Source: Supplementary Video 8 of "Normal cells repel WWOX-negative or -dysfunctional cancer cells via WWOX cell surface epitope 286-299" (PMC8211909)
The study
The authors bring together cells with functional WWOX and cells lacking WWOX or carrying a dysfunctional form, and test how each kind responds to the other in migration, signalling and survival.

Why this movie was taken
It follows binding between three signalling proteins after a sudden encounter between the two cell kinds. Wwox knockout mouse embryonic fibroblasts (MEF), growing as a monolayer, transiently overexpress ECFP-IκBα, EGFP-ERK and DsRed-WWOX. After 24-48 h of culture, wild-type MEF were added from suspension. The single panel shows corrected FRET (FRETc), in which energy passes from ECFP to EGFP to DsRed when the three proteins are close together; it is displayed as whitish pixels on black. The added wild-type cells do not carry the constructs. The colour bar is labelled DeltaF/F. Coloured ovals are measurement regions (two labelled ROI 3, one ROI 4); the paper does not say which cell each encloses. The printed clock (minutes:seconds) runs from about 0 to 1440 min, so about 15 min per frame. Scale bar 50 µm.

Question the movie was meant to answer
Does the three-protein FRET signal in the knockout cells change over time after wild-type cells are added, and if so when and where?

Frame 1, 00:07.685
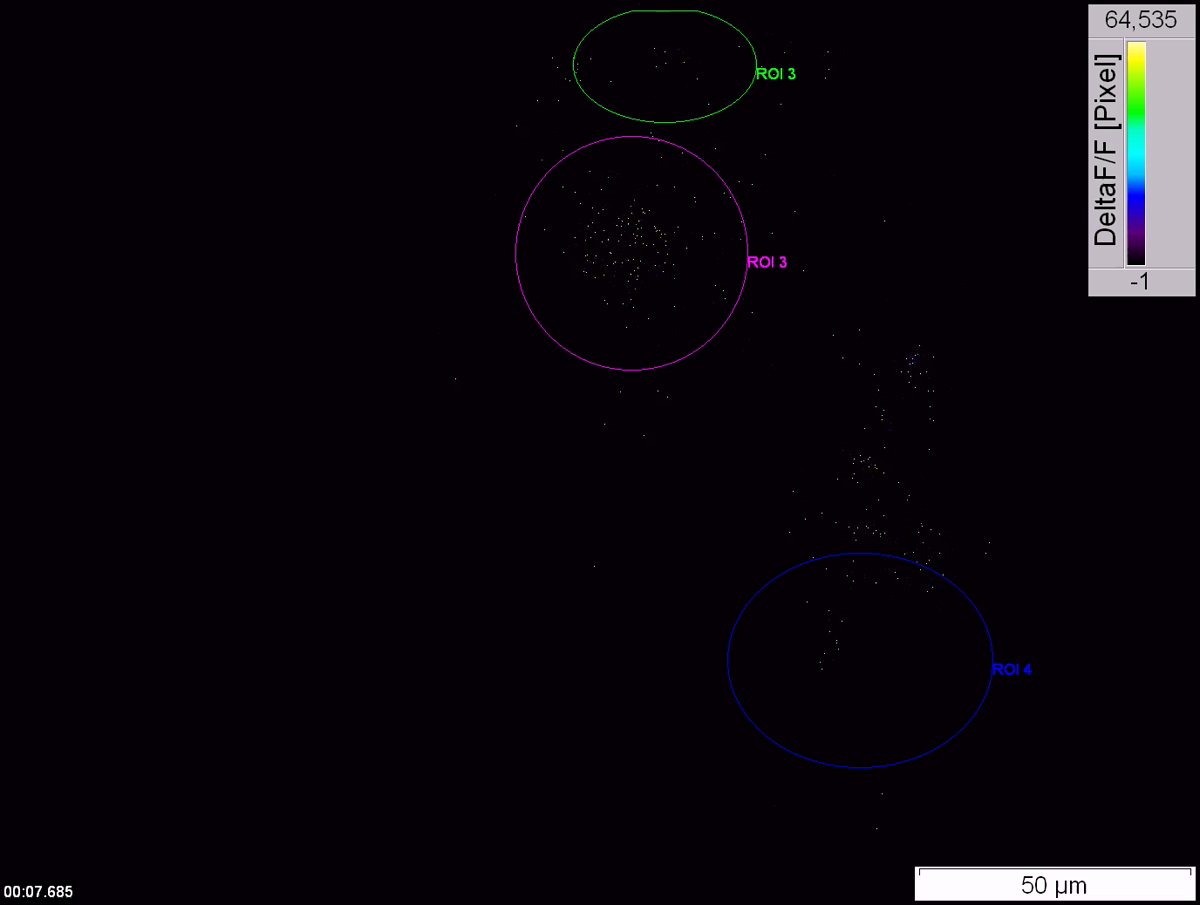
The knockout fibroblasts in this monolayer carry three tagged signalling proteins. IκBα normally holds NF-κB inactive in the cytoplasm, ERK is the kinase that relays growth-factor signals, and WWOX is an adaptor whose WW domains bind partner proteins. In other work WWOX associates with both ERK and IκBα, so the three could form one complex linking the MAPK and NF-κB pathways (PMC5864757). Energy passes from ECFP through EGFP to DsRed only when the tags lie within roughly 10 nm, so FRETc reports proximity, not protein amount. Because DsRed-WWOX is reintroduced, these transfected cells are no longer strictly WWOX-free.

At about 8 seconds on the clock, association is sparse. FRETc forms a loose cluster in the larger ROI 3 and an elongated patch reaching the upper part of ROI 4; the smaller ROI 3 and most of ROI 4 are nearly empty. The paper's transmitted-light recording of this field (Video 9) places the cluster in a rounded cell about 21 µm across, still tethered to its neighbours, and the patch in spread, elongated fibroblasts. Rounded, refractile cells without FRETc lie nearby, one inside ROI 4; these are probably the added wild-type cells. The clustering on cells suggests weak complex formation, but the reciprocal recording (Video 10) is blank at this time, so detection may limit this baseline.

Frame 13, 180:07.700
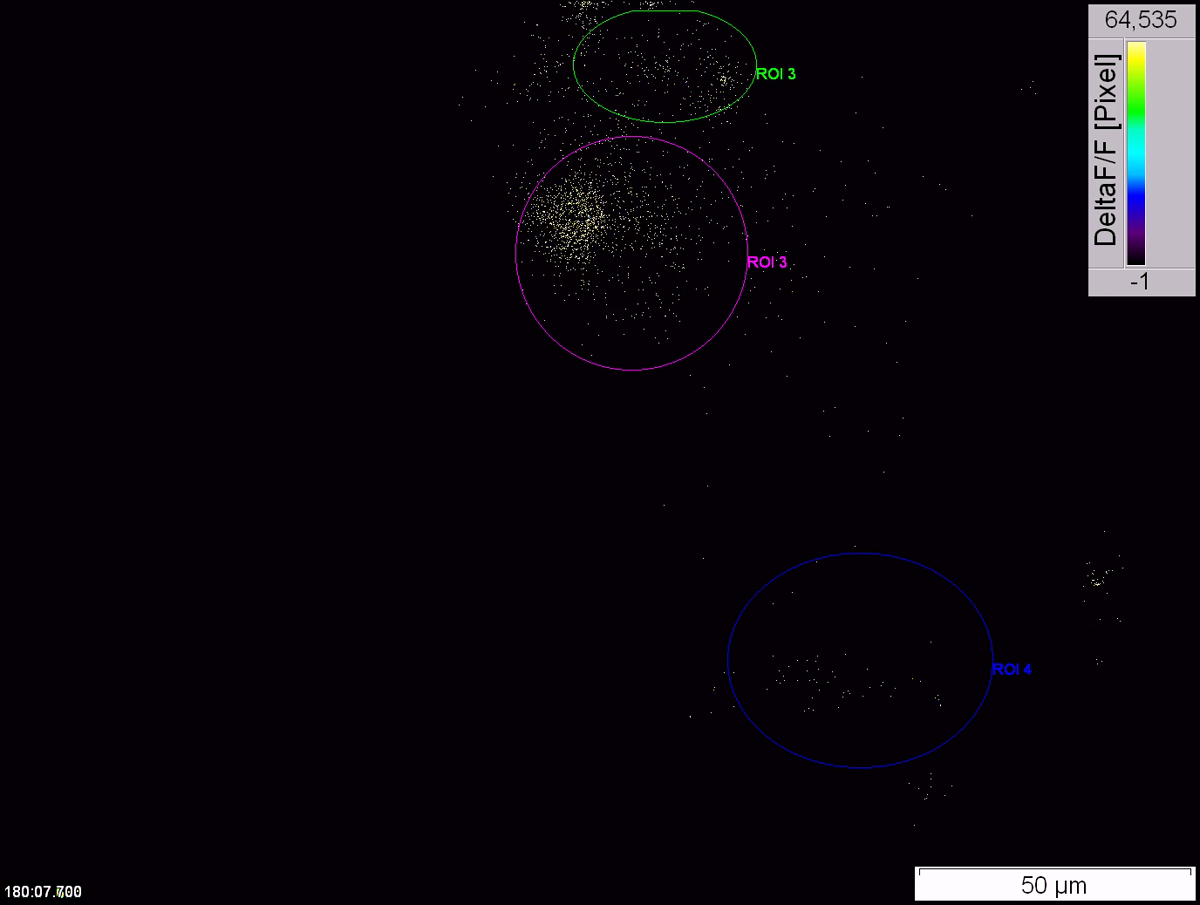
The transfected cell in the larger ROI 3 flattens while its IκBα, ERK and WWOX come closer together. Transmitted light of the same field (Video 9) shows it rounded at the start, flat by 30 minutes and broadly spread by 180. FRETc is well above its starting level by 60 minutes and roughly doubles by 180, densest in a compact zone in the granule-rich centre, with a thinner halo and little signal in the lamella. Spreading thins a cell, so rounding cannot explain this rise; continued build-up of the overexpressed proteins still could.

In ROI 4, a rounded cell without FRETc, probably wild-type, spreads against a transfected fibroblast within 45 minutes. FRETc around this encounter is strongest at 60 minutes but sparse by 120, so contact is not followed by a sustained rise here during these hours. The smaller ROI 3, which crosses a clump of cells, stays raised.

All signal vanishes at 30 minutes although the cells remain visible and in focus, then appears in every cell at 45. The reciprocal recording (Video 10) is also blank until 45 minutes, so this shared onset probably reflects detection rather than a response, and only the later divergence between cells is informative.

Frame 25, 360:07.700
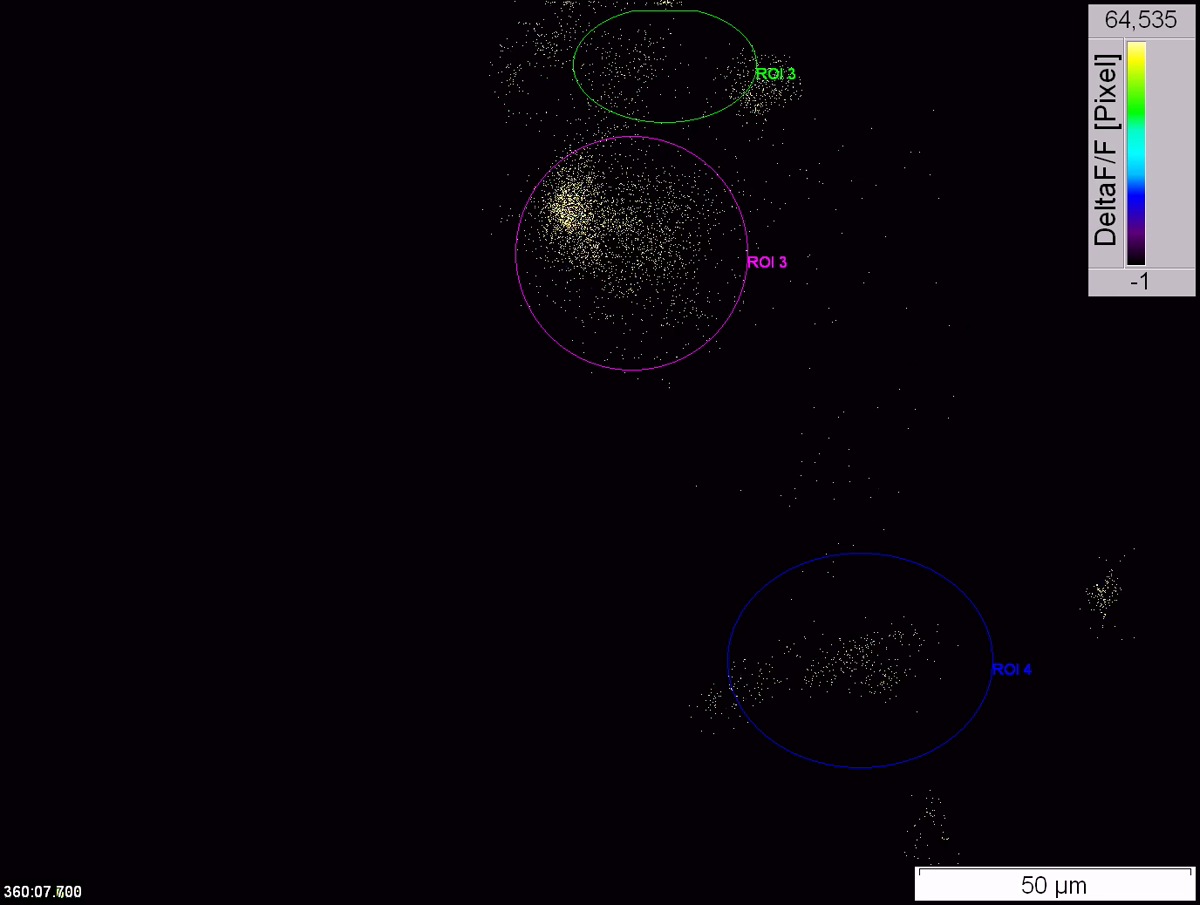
The complex-forming state is holding in the transfected cells and, in the spread cell within the larger ROI 3, extending. Its compact zone of IκBα-ERK-WWOX proximity persists and peaks at 360 minutes, while the halo fills into a domain roughly 27 µm across. Transmitted light (Video 9) shows a single flat cell about 65 µm wide here, so the complexes occupy its organelle-rich central part and hardly enter the lamella; no overlapping neighbour is needed to explain the domain. The compact zone lies on a granular, probably perinuclear patch.

FRETc also dips and recovers in all cells together, lowest near 270 minutes and high at 210, 300 and 360. Transmitted light stays equally sharp, so this synchrony suggests detection rather than defocus or signalling pulses. ROI 4 recovers to an elongated patch that fills a spindle-shaped cell, so I was too quick to call its association unsustained.

Two neighbours are rounding up. The new cluster at the edge of the smaller ROI 3 sits on a rounded, blebbing cell, and the small cluster outside ROI 4 lies in a granular cell that retracts from its spread form and stays tethered to the spindle-shaped cell by a thin strand.

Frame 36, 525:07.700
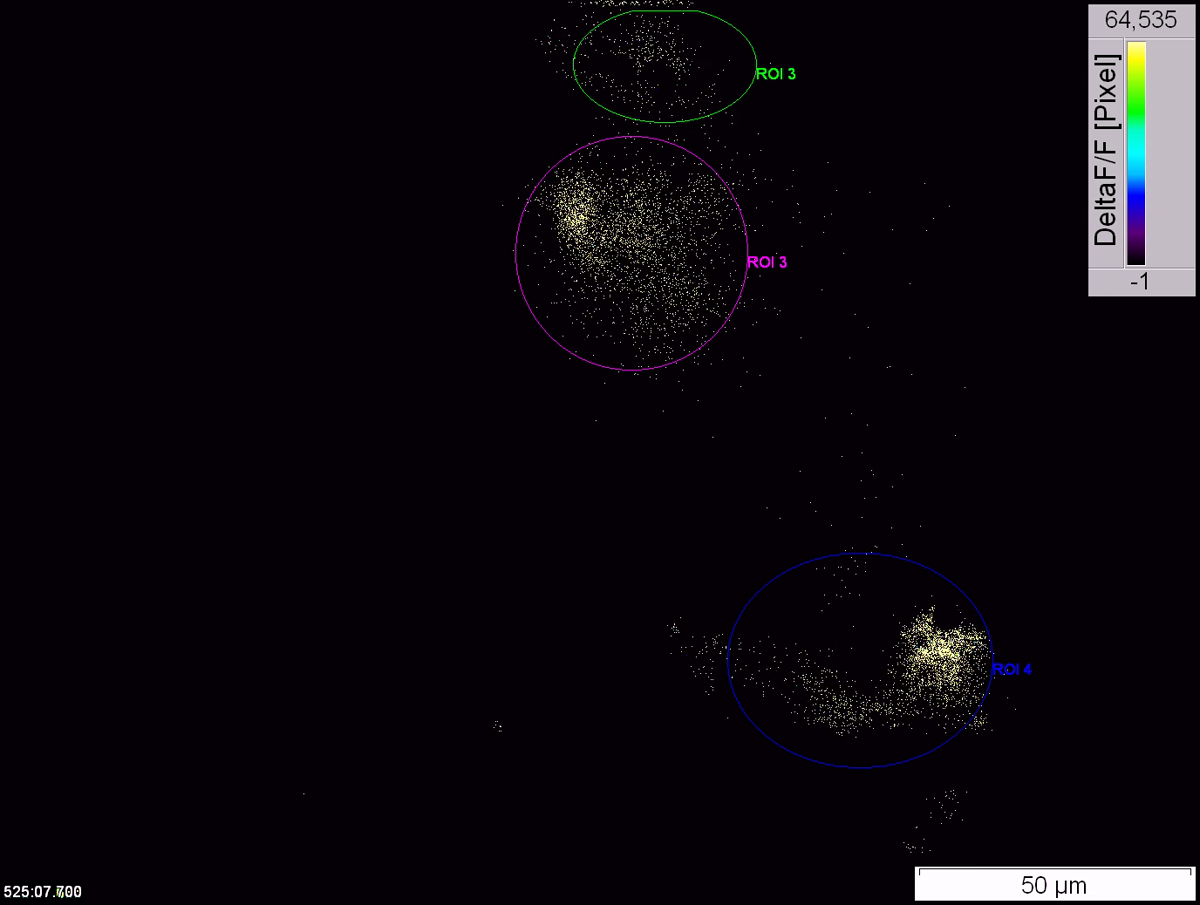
A rounded, construct-bearing cell is drawn into ROI 4, where its IκBα, ERK and WWOX then associate more strongly than in any other cell here. In transmitted light (Video 9) this granular cell was tethered to ROI 4's elongated cell by a thin strand; between 435 and 450 minutes it moves about 17 µm and ends up against it, while the strand disappears. Contraction of the strand probably pulled it. The arch of FRETc seen at the border at 420 minutes is the upper part of this ring-like cell, whose centre is signal-poor.

ROI 4's rise is therefore partly an arrival, but FRETc over this cell also rises about fourfold within that step and further by 525 minutes. It was already round, so rounding alone does not explain the gain. From 450 minutes the cell looks blebbed and granular, as dying cells do, so compaction or autofluorescence could contribute; other granular cells in the field show almost no FRETc, which argues against autofluorescence alone.

The elongated neighbour keeps a thin crescent of signal, and two separate transfected cells now touch. The spread cell in the larger ROI 3 holds its compact zone and broad domain. The cluster at the edge of the smaller ROI 3 fades by 450 minutes, so it was not a sustained response.

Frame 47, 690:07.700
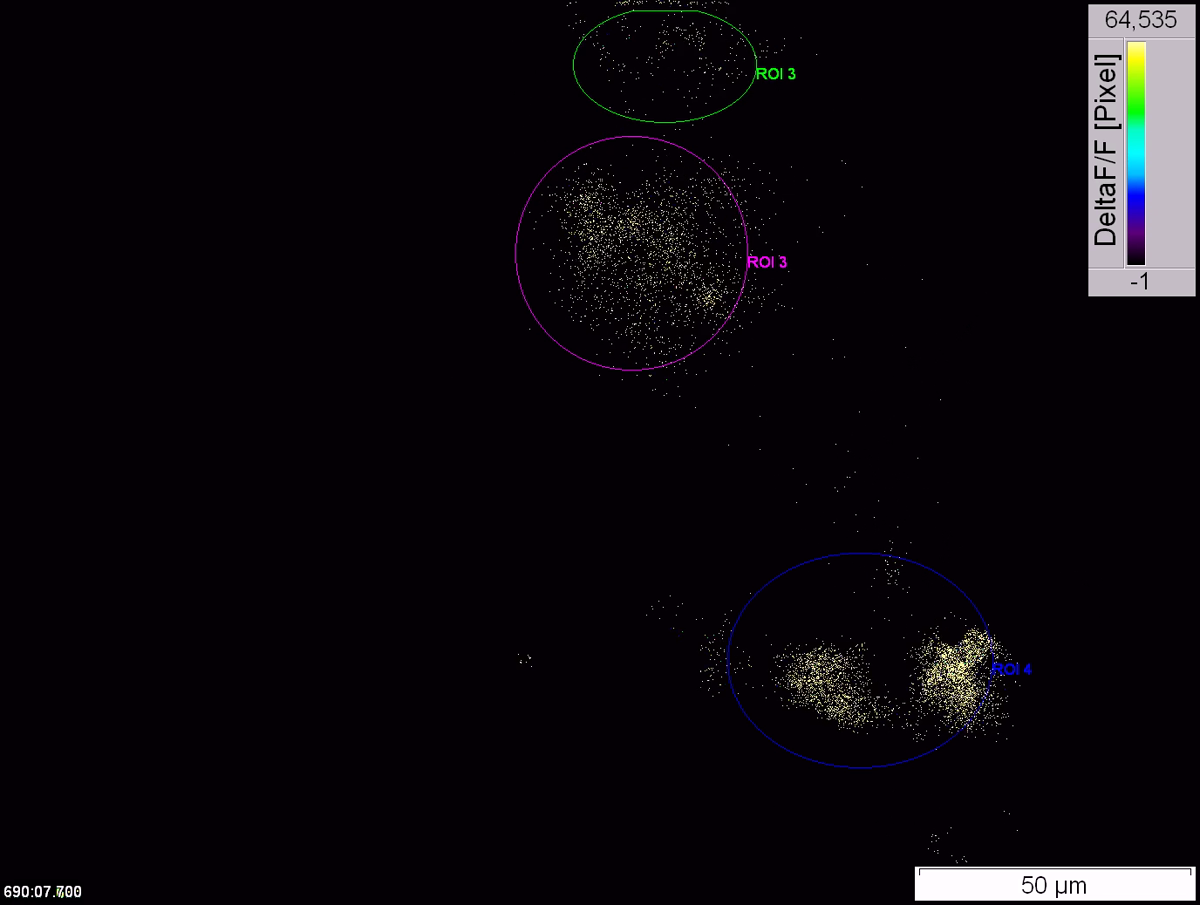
The second construct-bearing cell in ROI 4, the elongated neighbour, now shows strong IκBα-ERK-WWOX proximity of its own. Transmitted light (Video 9) shows it retracted into an oval about 24 µm long and separate from the dense cell, so these are two cells rather than lobes of one. At 525 minutes its complexes lay in a thin crescent along its lower rim. From 600 minutes FRETc gathers in granular cytoplasm on the side away from the dense cell, beside a sharply outlined structure about 10 µm long that contains two bright bodies, probably the nucleus with nucleoli. By 690 it fills that cytoplasm, while the probable nucleus is poor in signal, so the complexes are mainly cytoplasmic. Retraction thickens the cytoplasm; new complex assembly may add to this.

The rise is local. The larger ROI 3 loses its compact zone while keeping its broad domain, and the smaller ROI 3 stays sparse. Complexes in the spread cell may be redistributing or partly dissociating. The dense right-hand cell persists; the signal-poor notch at its edge holds a small refractile particle that was attached to this cell before it reached ROI 4, probably debris or a shed bleb. The shared dip at 555-585 minutes again looks like detection.

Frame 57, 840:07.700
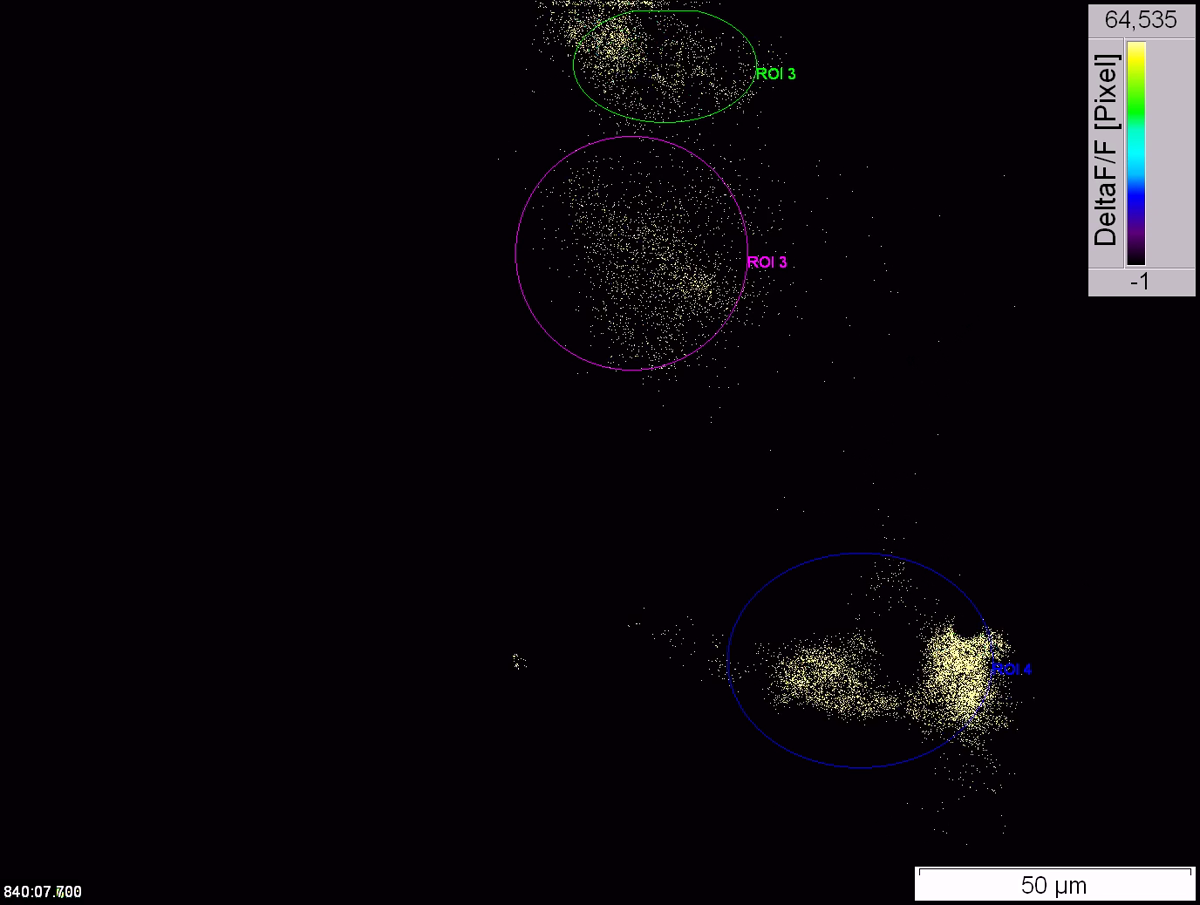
Both ROI 4 cells gain IκBα-ERK-WWOX proximity while the spread cell in the larger ROI 3 does not. The left-hand cell brightens mostly between 690 and 780 minutes, and the dense right-hand cell rises by 780 and again at 840. Because the larger ROI 3 stays level and its domain thins on one side, a shared optical gain is unlikely; more complex assembly or thicker cytoplasm could explain the local rise.

Transmitted light (Video 9) shows both cells becoming granular. The left-hand one keeps its narrow nucleus-like outline free of dense signal, and the right-hand one stays rounded and blebbed. A signal-poor strip of flat cytoplasm, part of a fan-shaped cell extending above ROI 4, occupies the dark space between them, and the strip of FRETc below partly refills. The notch stays on the refractile particle, which explains why it keeps its place. A third cell is rounding up just below the right-hand one, and faint signal begins to reach it from 825 minutes.

At the smaller ROI 3, FRETc appears at the field edge, thickens by 795 minutes and forms a dense patch across the border by 840. It follows a granular, refractile mass in a clump of cells there, so this gain is partly an arrival.

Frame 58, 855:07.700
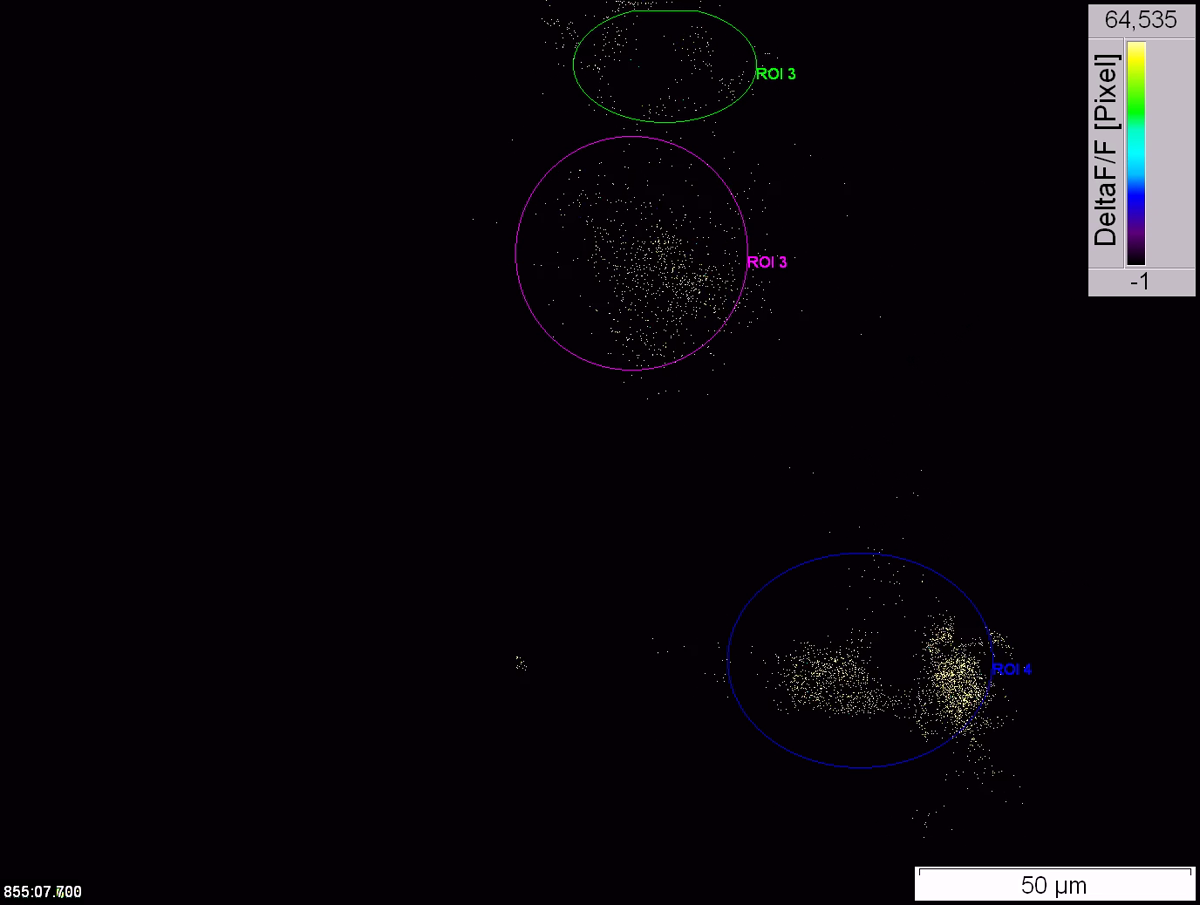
The three-protein complexes probably did not come apart over these 15 minutes, even though FRETc falls by about two-thirds overall and in every construct-bearing cell together. Transmitted light of the same field (Video 9) remains equally sharp, so a detection or image-correction change is likelier than defocus. A factor in the medium reaching all cells at once cannot be excluded, but the spatial pattern of IκBα-ERK-WWOX proximity survives: both ROI 4 cells keep their domains and joining strip, and the larger ROI 3 keeps a thinner central domain.

The loss is uneven. The dense patch at the border of the smaller ROI 3 almost disappears, although the granular mass that carried it is still present at the field edge. In ROI 4, the gap at the edge of the right-hand cell widens. Its refractile particle has not visibly grown, so weak signal around it has probably dropped below detection. Recovery in the next frames would confirm that.

